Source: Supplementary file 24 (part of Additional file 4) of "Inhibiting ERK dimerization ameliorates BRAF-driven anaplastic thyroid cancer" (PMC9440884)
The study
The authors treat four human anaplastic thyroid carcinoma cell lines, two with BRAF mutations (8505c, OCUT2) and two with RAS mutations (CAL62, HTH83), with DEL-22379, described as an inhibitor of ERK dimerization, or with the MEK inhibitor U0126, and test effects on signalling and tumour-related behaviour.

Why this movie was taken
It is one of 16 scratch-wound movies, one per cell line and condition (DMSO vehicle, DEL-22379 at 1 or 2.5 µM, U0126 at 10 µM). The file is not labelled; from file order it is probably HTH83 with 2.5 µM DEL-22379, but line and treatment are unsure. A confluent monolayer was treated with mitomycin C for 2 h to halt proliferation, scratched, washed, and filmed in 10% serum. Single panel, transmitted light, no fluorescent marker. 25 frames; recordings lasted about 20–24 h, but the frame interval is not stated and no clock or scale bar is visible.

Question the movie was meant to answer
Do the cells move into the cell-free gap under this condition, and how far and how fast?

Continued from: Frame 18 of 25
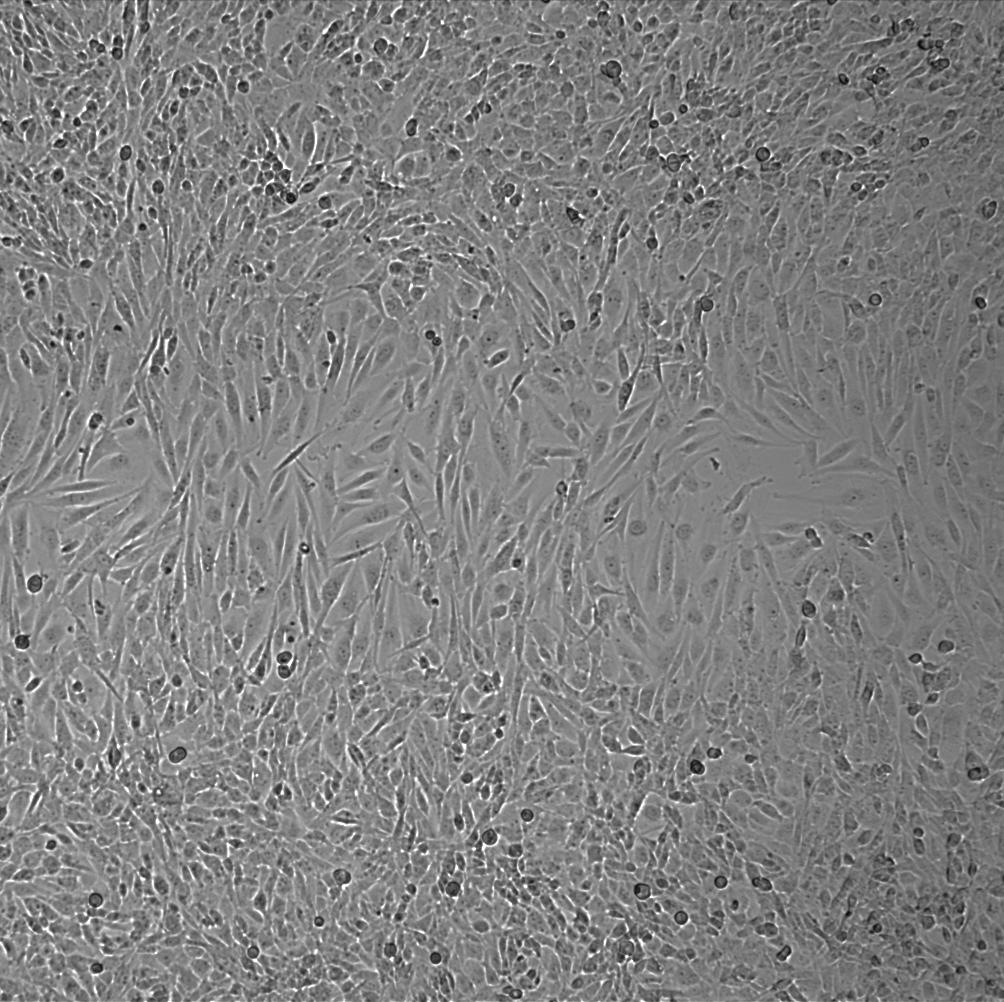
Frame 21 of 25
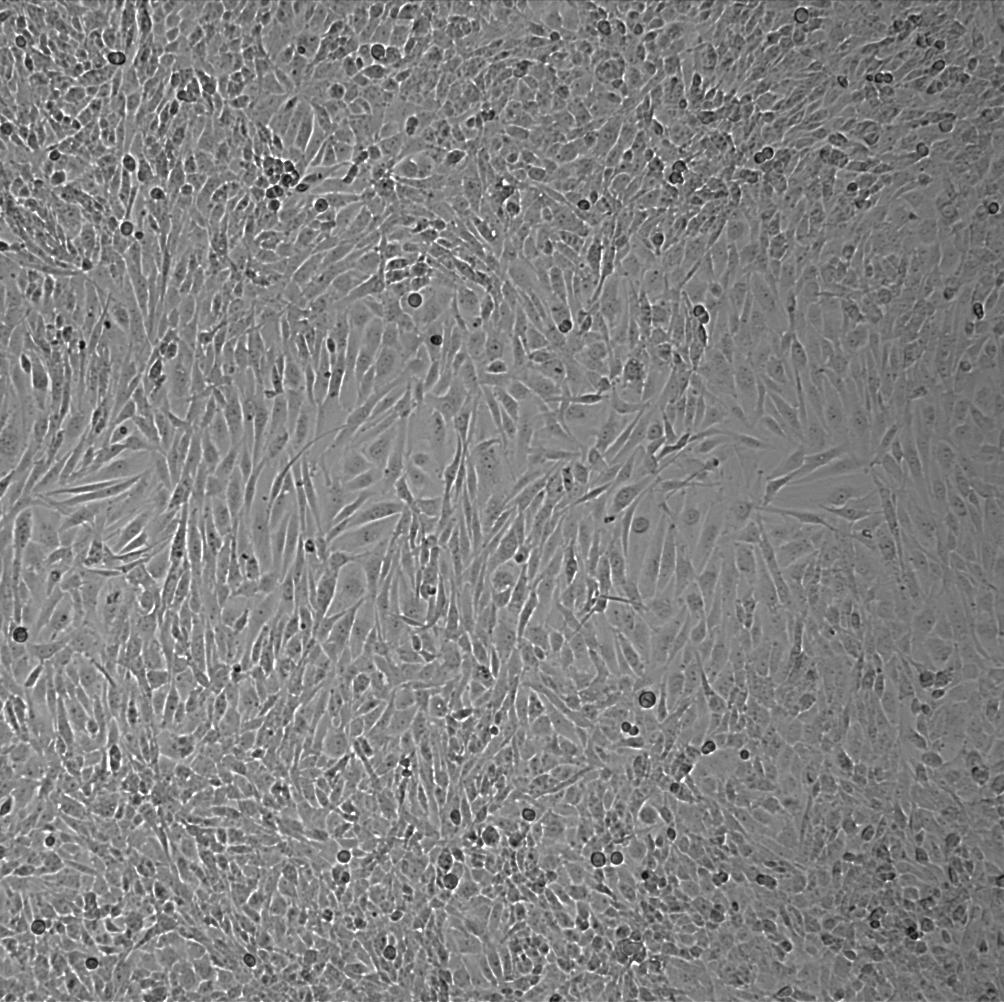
The two sheets have nearly completed closure: cells from the surrounding margins reach into the last bare patch in the right channel, dividing it into small spaces between long processes. Elsewhere the merged layer is settling. Several broad, flat cells near the seam have barely shifted, while spindle cells still change position, so lost free edges and new contacts probably now curb net advance. The layer remains sparser than the sheets behind it, and many cells at the left pocket still lie along the seam.

Mitotic escape is better supported. The tight pair in the lower sheet flattened into two adjacent cells by the next frame, as expected if daughters respread, and the cell with the metaphase-like bar later lost its round form, though its daughters cannot be traced. In the upper sheet, a cell that was spherical at frames 18 and 19 became a tight pair at frame 20 and remains so, so division is not confined to one side. Another lower-sheet cell rounded up and shows internal bar-like texture, while a smaller round neighbour became two tiny bodies, either division or apoptotic fragmentation. Such events remain few. Without the control, near-closure shows only that any drug present did not prevent migration.

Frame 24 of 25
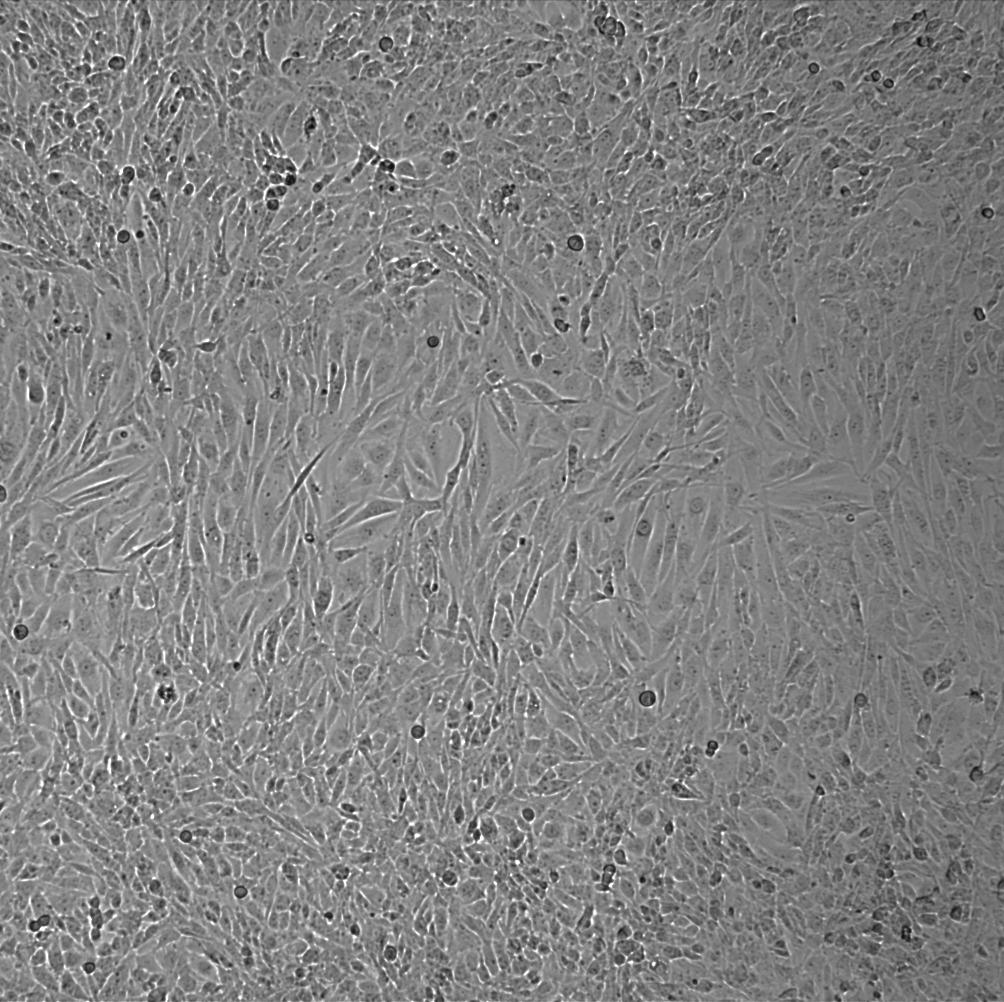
The cells have closed the wound to within small slits, and the last free space has been taken up by stretching as well as crawling. In the right channel, spindle cells now fan out side by side over the former bare patch, their long processes converging on one point. Near the seam, cells still change shape and position, and one has become distinctly branched, but there is no clear net advance. Contact on all sides probably now limits directed protrusion. The merged layer remains sparser than the sheets behind it.

Cell death now looks likely alongside mitotic escape. In the lower sheet, a dark, lobed body appeared in a flat region and became a blebbed cluster one frame later, as in apoptosis; mitomycin C damage or any drug present could contribute. The nearby cell with bar-like texture stays round, so mitotic delay or arrest is more plausible than prompt division. Its neighbour's two tiny bodies have vanished, leaving their fate unresolved.

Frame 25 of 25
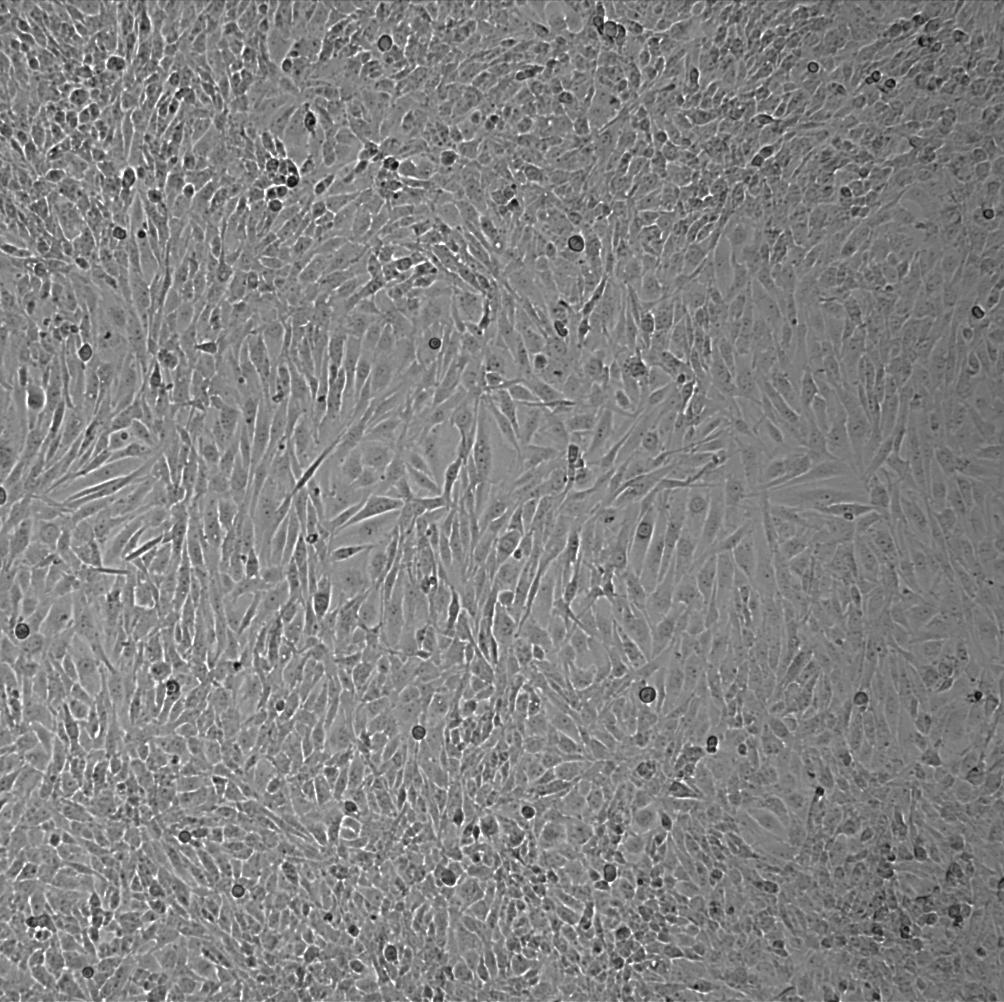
The cells keep the closed wound as a sparse, connected layer, with little further net movement. Most spindles in the right-hand fan and at the left pocket hold their places, and the branched cell near the seam has slimmed its processes, so protrusions still remodel without driving advance.

The blebbed cluster in the lower sheet is now a more compact, dark body. That still fits apoptosis, but one frame cannot prove it, and a rounded cell blebbing transiently is possible. In the upper sheet near the former left margin, a cell has rounded up within one frame; mitotic entry or detachment could explain it. The large round cells in the lower sheet persist, consistent with arrest or loose attachment.

Overall, these cells invaded from both sides and largely closed the gap by about frame 18, roughly 14–17 h if frames span the recording evenly. Of the four consecutive files with cells of this appearance, this wound closes most completely; the others still have gaps of roughly 4, 8 and 25% of the field at their last frame. That is not what a high inhibitor dose should do, so this could be the vehicle control. One wound per file cannot settle it.

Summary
Removing neighbours gave the carcinoma cells a free edge, and they switched from spreading to directed mesenchymal migration. Times assume 25 frames evenly spaced over 20–24 h. By frame 2 (about 1 h), lamellipodia, probably Rac- and Arp2/3-driven, lined both fronts. By frame 4 (2.5–3 h), cell bodies were following, and rows behind the edge elongated toward the gap. Both fronts advanced about equally, halving the gap by frame 6 (4–5 h), while cells deep in the sheets hardly moved, so the layer thinned. Leaders then loosened from the sheets, bridging patches by frame 12 (9–11 h) and merging the centre by frame 15 (12–14 h). The wound was largely closed by frame 18 (14–17 h), with only slits left at frame 24. Spindle-cell crawling did most of the work, helped by broad flat cells spreading. Net advance then faded while protrusions kept remodelling, as expected when contacts replace free edges. A few cells rounded up; several of these probably divided and at least one probably died.

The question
Yes: the cells entered the gap from both sides and almost closed it. The gap began at about two-fifths of the field height. Between frames 1 and 6, each front advanced by roughly a tenth of the field height, about 2% per frame, slowing to about 1.4% per frame by frames 6–9; first contacts came by frame 12 and near-closure by frame 18. How far and how fast is known only relatively, because scale and frame interval are missing. The treatment label is doubtful. The four consecutive files 22–25 show cells of the same appearance; by frame 12 the gap had shrunk by about 34% of the field here, against 25, 16 and 32% in files 22, 23 and 25, and at the end those three still had gaps of about 8, 25 and 4%. If file order were DMSO, 1 µM, 2.5 µM, U0126, the higher DEL-22379 dose would have outpaced vehicle. An alternative order with this file as DMSO and file 23 as 2.5 µM DEL-22379 would fit a dose-dependent slowing, and ERK2 dimers are reported to be needed for migration of mammary tumour cells (PMC12692606). That is a guess from one wound per file, with slightly different starting widths; ERK activity is not visible. This movie should not be used as evidence that migration resists the drug until its label is known.

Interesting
First, leaders left the sheets singly and cells appeared to interleave at the seam (frames 9–15). This suggests weak cohesion and incomplete contact inhibition of locomotion. I am fairly sure of the dispersal, less of the mixing. Label the two sheets differently, track crossings, and stain or restore E-cadherin.

Second, some cells divided despite mitomycin C. One near the lower front was round for about four frames, then split at frame 8; others went from sphere to pair at frames 17, 18 and 20, on both sides of the wound, and one held a metaphase-like bar for three frames. Other cells stayed round to the end. This could be incomplete block, mitotic delay or damage. I am fairly sure that a few divided, but not that all daughters survived. Test with a histone reporter, EdU, phospho-histone H3 and a caspase dye, with and without mitomycin C.

Third, cells filling the last pockets lay along the former gap or fanned from one point (frames 18–25), while others pointed across it. Late closure geometry may set lasting alignment. The pattern is clear at the left pocket and weaker on the right; its cause is a guess. Test by varying gap shape, mapping orientation and inhibiting myosin.

